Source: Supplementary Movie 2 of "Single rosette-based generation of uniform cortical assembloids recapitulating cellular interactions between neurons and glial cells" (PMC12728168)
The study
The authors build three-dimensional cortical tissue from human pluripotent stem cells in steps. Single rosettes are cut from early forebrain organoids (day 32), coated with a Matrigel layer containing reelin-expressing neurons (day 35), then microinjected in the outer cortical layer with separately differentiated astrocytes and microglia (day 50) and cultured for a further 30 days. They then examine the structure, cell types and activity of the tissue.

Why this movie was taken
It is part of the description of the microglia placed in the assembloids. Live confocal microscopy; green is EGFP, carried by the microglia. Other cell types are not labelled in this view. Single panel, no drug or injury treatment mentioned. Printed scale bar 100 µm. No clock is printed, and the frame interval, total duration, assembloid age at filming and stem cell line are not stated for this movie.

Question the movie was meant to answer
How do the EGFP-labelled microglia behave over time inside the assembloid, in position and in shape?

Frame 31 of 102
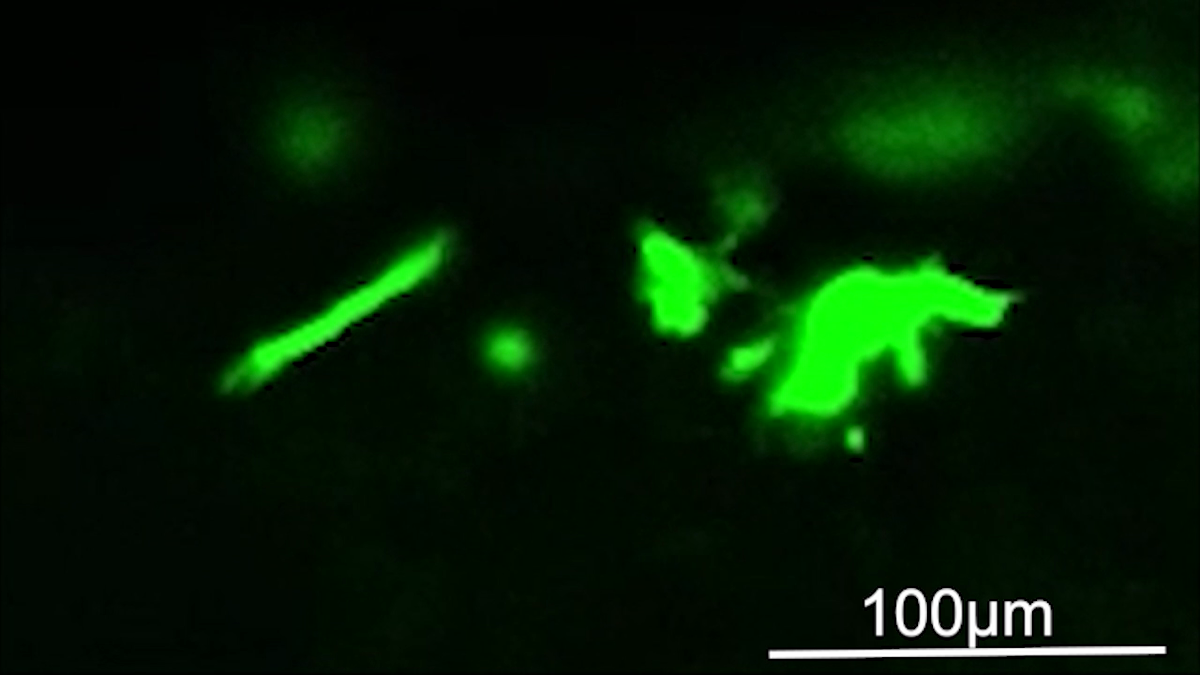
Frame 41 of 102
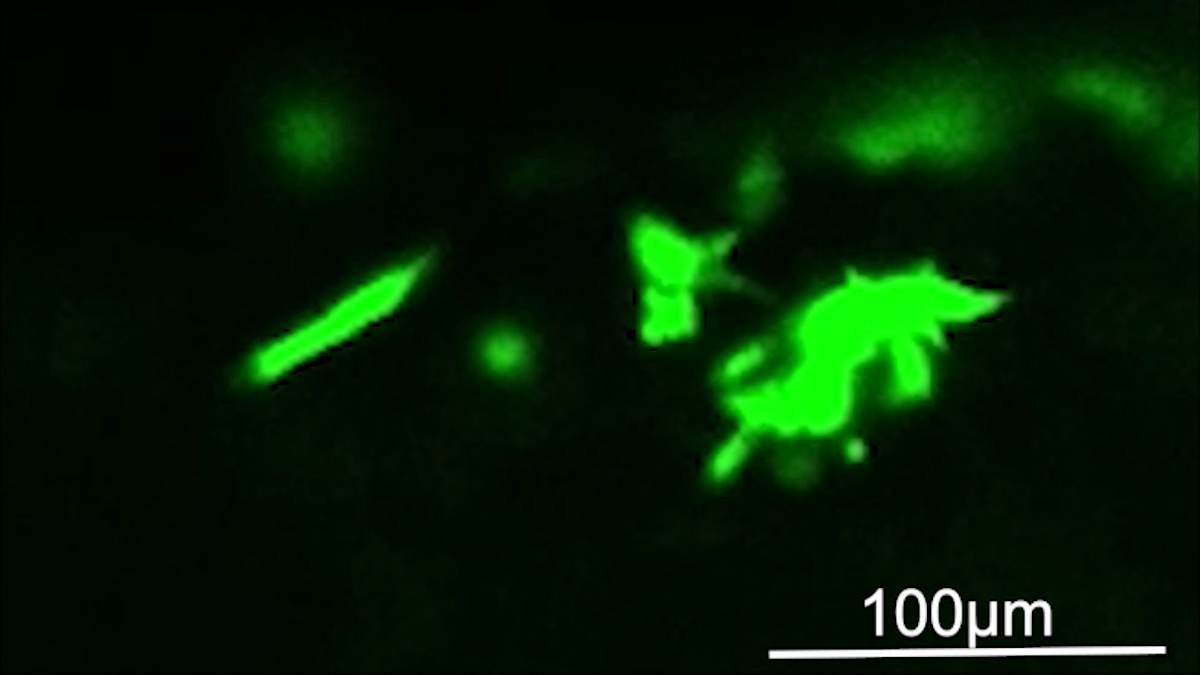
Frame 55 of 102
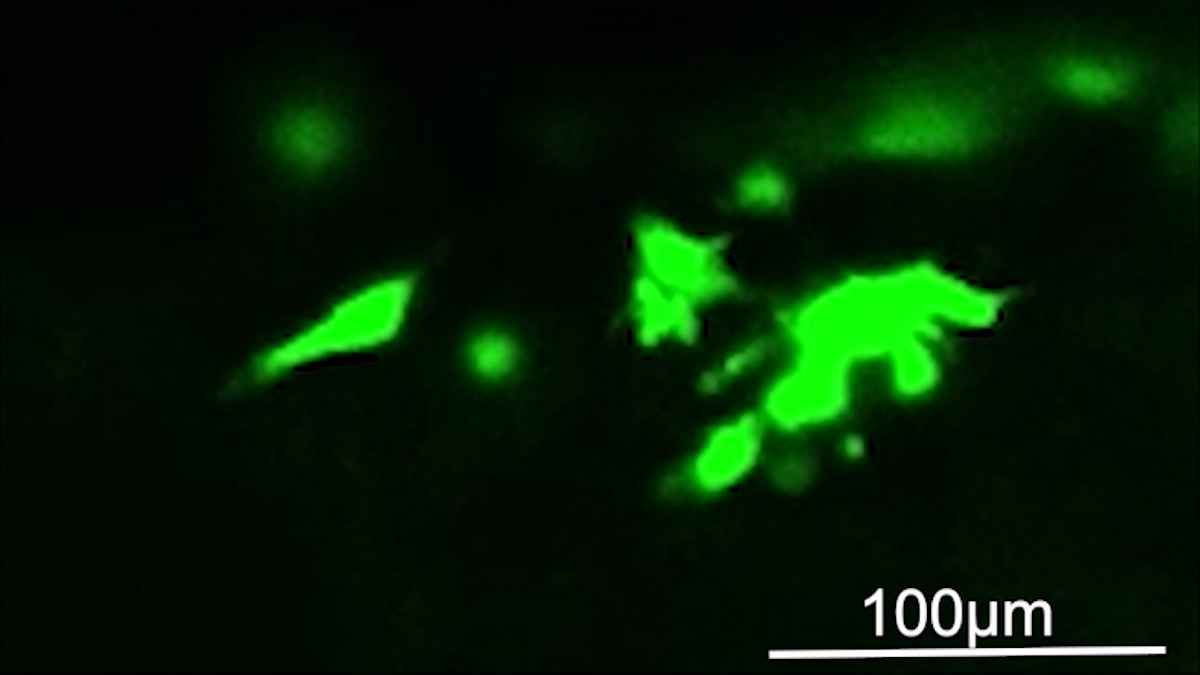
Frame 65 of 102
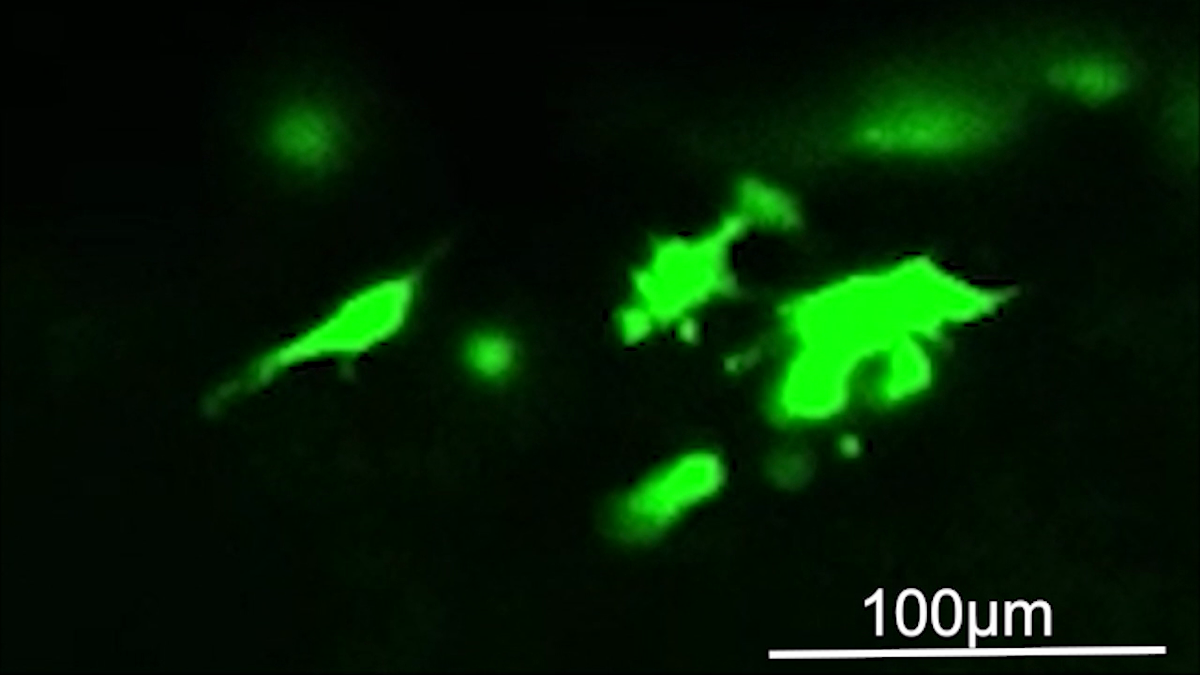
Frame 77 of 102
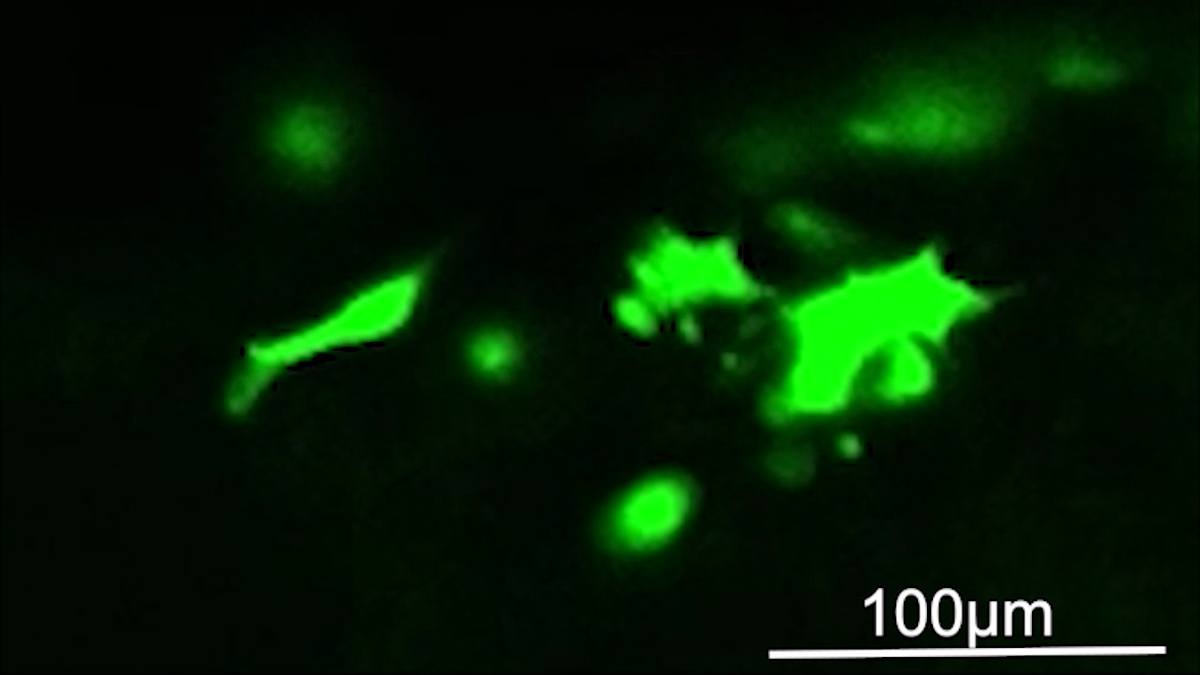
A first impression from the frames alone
A finger thickens, curls and nearly rings a persistent dim space about 8 µm wide, without closing it down. Seen: a finger grows at 31-41, clubs, curls against the foot at 77-89 and leaves a pocket that is dim rather than fully black. The pocket does not shrink by 101 and reopens near the finger's base. Known: microglia can enwrap cell bodies and form phagocytic cups. Inference: the bay may hold an unlabelled soma that the arm is wrapping around, or may be a failed engulfment. The dim interior could be a thin EGFP sheet above or below the focal plane, or only glare from the saturated rim. The arm may also be folding on itself with nothing inside.

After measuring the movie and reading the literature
Microglial finger curls round a small dim pocket
In one microglial mass in one movie, an arm thickens and swings until its tip meets another part of the mass and rings a small dim space, but nothing in this one-colour, overexposed movie shows whether anything is inside it.

What decides the biology could not be tested: the movie has one colour, one plane, no clock and a saturated cell, and the event was seen once, in one mass.

The shape change itself is real. A spike present from the start becomes, between frames 31 and 51, a club about 10 µm wide. It leans towards the foot and narrows the bay between them, progressively through some 35 distinct images once duplicated frames are discounted.

Two parts of the first reading need correcting. The pocket is not constant: about 11-13 µm across at frames 39-57, 8 µm at 69-79 and 5-6 µm after 83, while its area falls from over 100 to 35-63 µm². And whether the ring closes depends on the brightness level: at level 180 it is closed in 6 of 6 images at 83-93 and open in 4 of 4 at 95-101; at 210 it is never closed.

The first reader noted the reopening at the base but not its full form. The link to the roof is fully bright in 12 of 12 images at 55-77 and down to 172-196 in 6 of 6 at 91-101, when the link to the foot has reached 230-254 (pictures). This may be contact and thinning, tilting out of focus, or two apposed cells; a local slit inside the mass after frame 89 keeps the last open.

Is anything inside? A glare model fitted outside the bay leaves residuals of -28 to +36 in the pocket, positive in 17 of 24 images; a faint real disc gives +27 to +54 in all 24. A cruder fit put the pocket near the disc's level at 59-81. So glare probably dominates, but a faint sheet or blurred object remains possible. Against simple folding, this is the only lasting enclosed gap found in the field. Against a fixed obstacle, the darkest point wanders over 5.3 by 7.1 µm. I favour ordinary folding at about 50%, wrapping of something unlabelled at 30%.

The other movies cannot test repetition. The paper reports active movement, suggests a potential to engulf synapses and shows fixed PSD95 stills; I found no ring or pocket in what I examined. Reversible envelopment without phagocytosis and aborted cups are already published. At most this is one unquantified example of a known behaviour. A multicolour z-stack at the ring stage would decide it.

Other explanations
1. Arm wrapping or trying to engulf an unlabelled cell or debris (about 30%). For: the enclosed space lasts through frames 83-93 and its darkest point stays within about 3 µm at 79-101; it is the only lasting hole in the field; such behaviour is known. Against: no cargo, no inward transport; over 55-101 the darkest point ranges over 5.3 by 7.1 µm, and late on it moves right while the spot and body centroid move left, so a fixed obstacle is not shown. 5-8 µm is small for a whole soma (established knowledge). Untested: a coloured target.
2. Two apposed microglia (about 12%). For: a slit inside the mass, minimum 250 at frame 89, 229-236 at 91-99, 242 at 101, and the contact line. Against: the slit is local. Untested: unclipped data.
3. Focus or depth change of a fixed fold (about 8% alone, likely contributory). For: the root dims in patches. Against: progressive growth and bending. Untested: no z-stack.
4. Noise, compression or repeated frames: rejected; the change is progressive through about 35 distinct images.

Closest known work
Nearest: PMC12782555 (opened at passages), reactive microglia in mouse slices envelop neuronal bodies partly or fully and often reverse without phagocytosis. Same: slow, reversible encirclement. Differs: body-to-body contact in prion disease, with neurons examined.
PMC9674339 (opened at passages): zebrafish microglial cups on apoptotic neurons; almost 60% close, about 40% abort. Differs: labelled targets and timed, volumetric imaging.
PMC11601909 (opened at passages): most enveloped neurons only partly encircled, by somas rather than pseudopodia; fixed tissue.
PMC7250868 (opened at passages): activated spinal microglia form and retract cups and later wrap motoneurons after injury.
PMC12268546 and PMC13016731 (openings only): microglia in human organoids; not opened.
Left as possibly new: only the in-plane switch of the arm's brighter link from roof to foot, seen once, which may be a depth effect.

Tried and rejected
Whole-field correlation for drift: first run used the empty first frame and is void; the repeat is dominated by cell motion. Spot tracking in a check selected no pixels; a peak tracker replaced it. Morphological closing did not isolate the open bay. The per-frame glare fit gave about +40 excess at 59-81 but its prediction jumped between neighbouring images; one fit over all frames gave -28 to +36. Both are approximate because true brightness is clipped. Red and blue show no structure in the clipped body. My earlier statement that the darkest point stayed within 5 µm over frames 55-101 was too tight: it ranges over 5.3 by 7.1 µm.

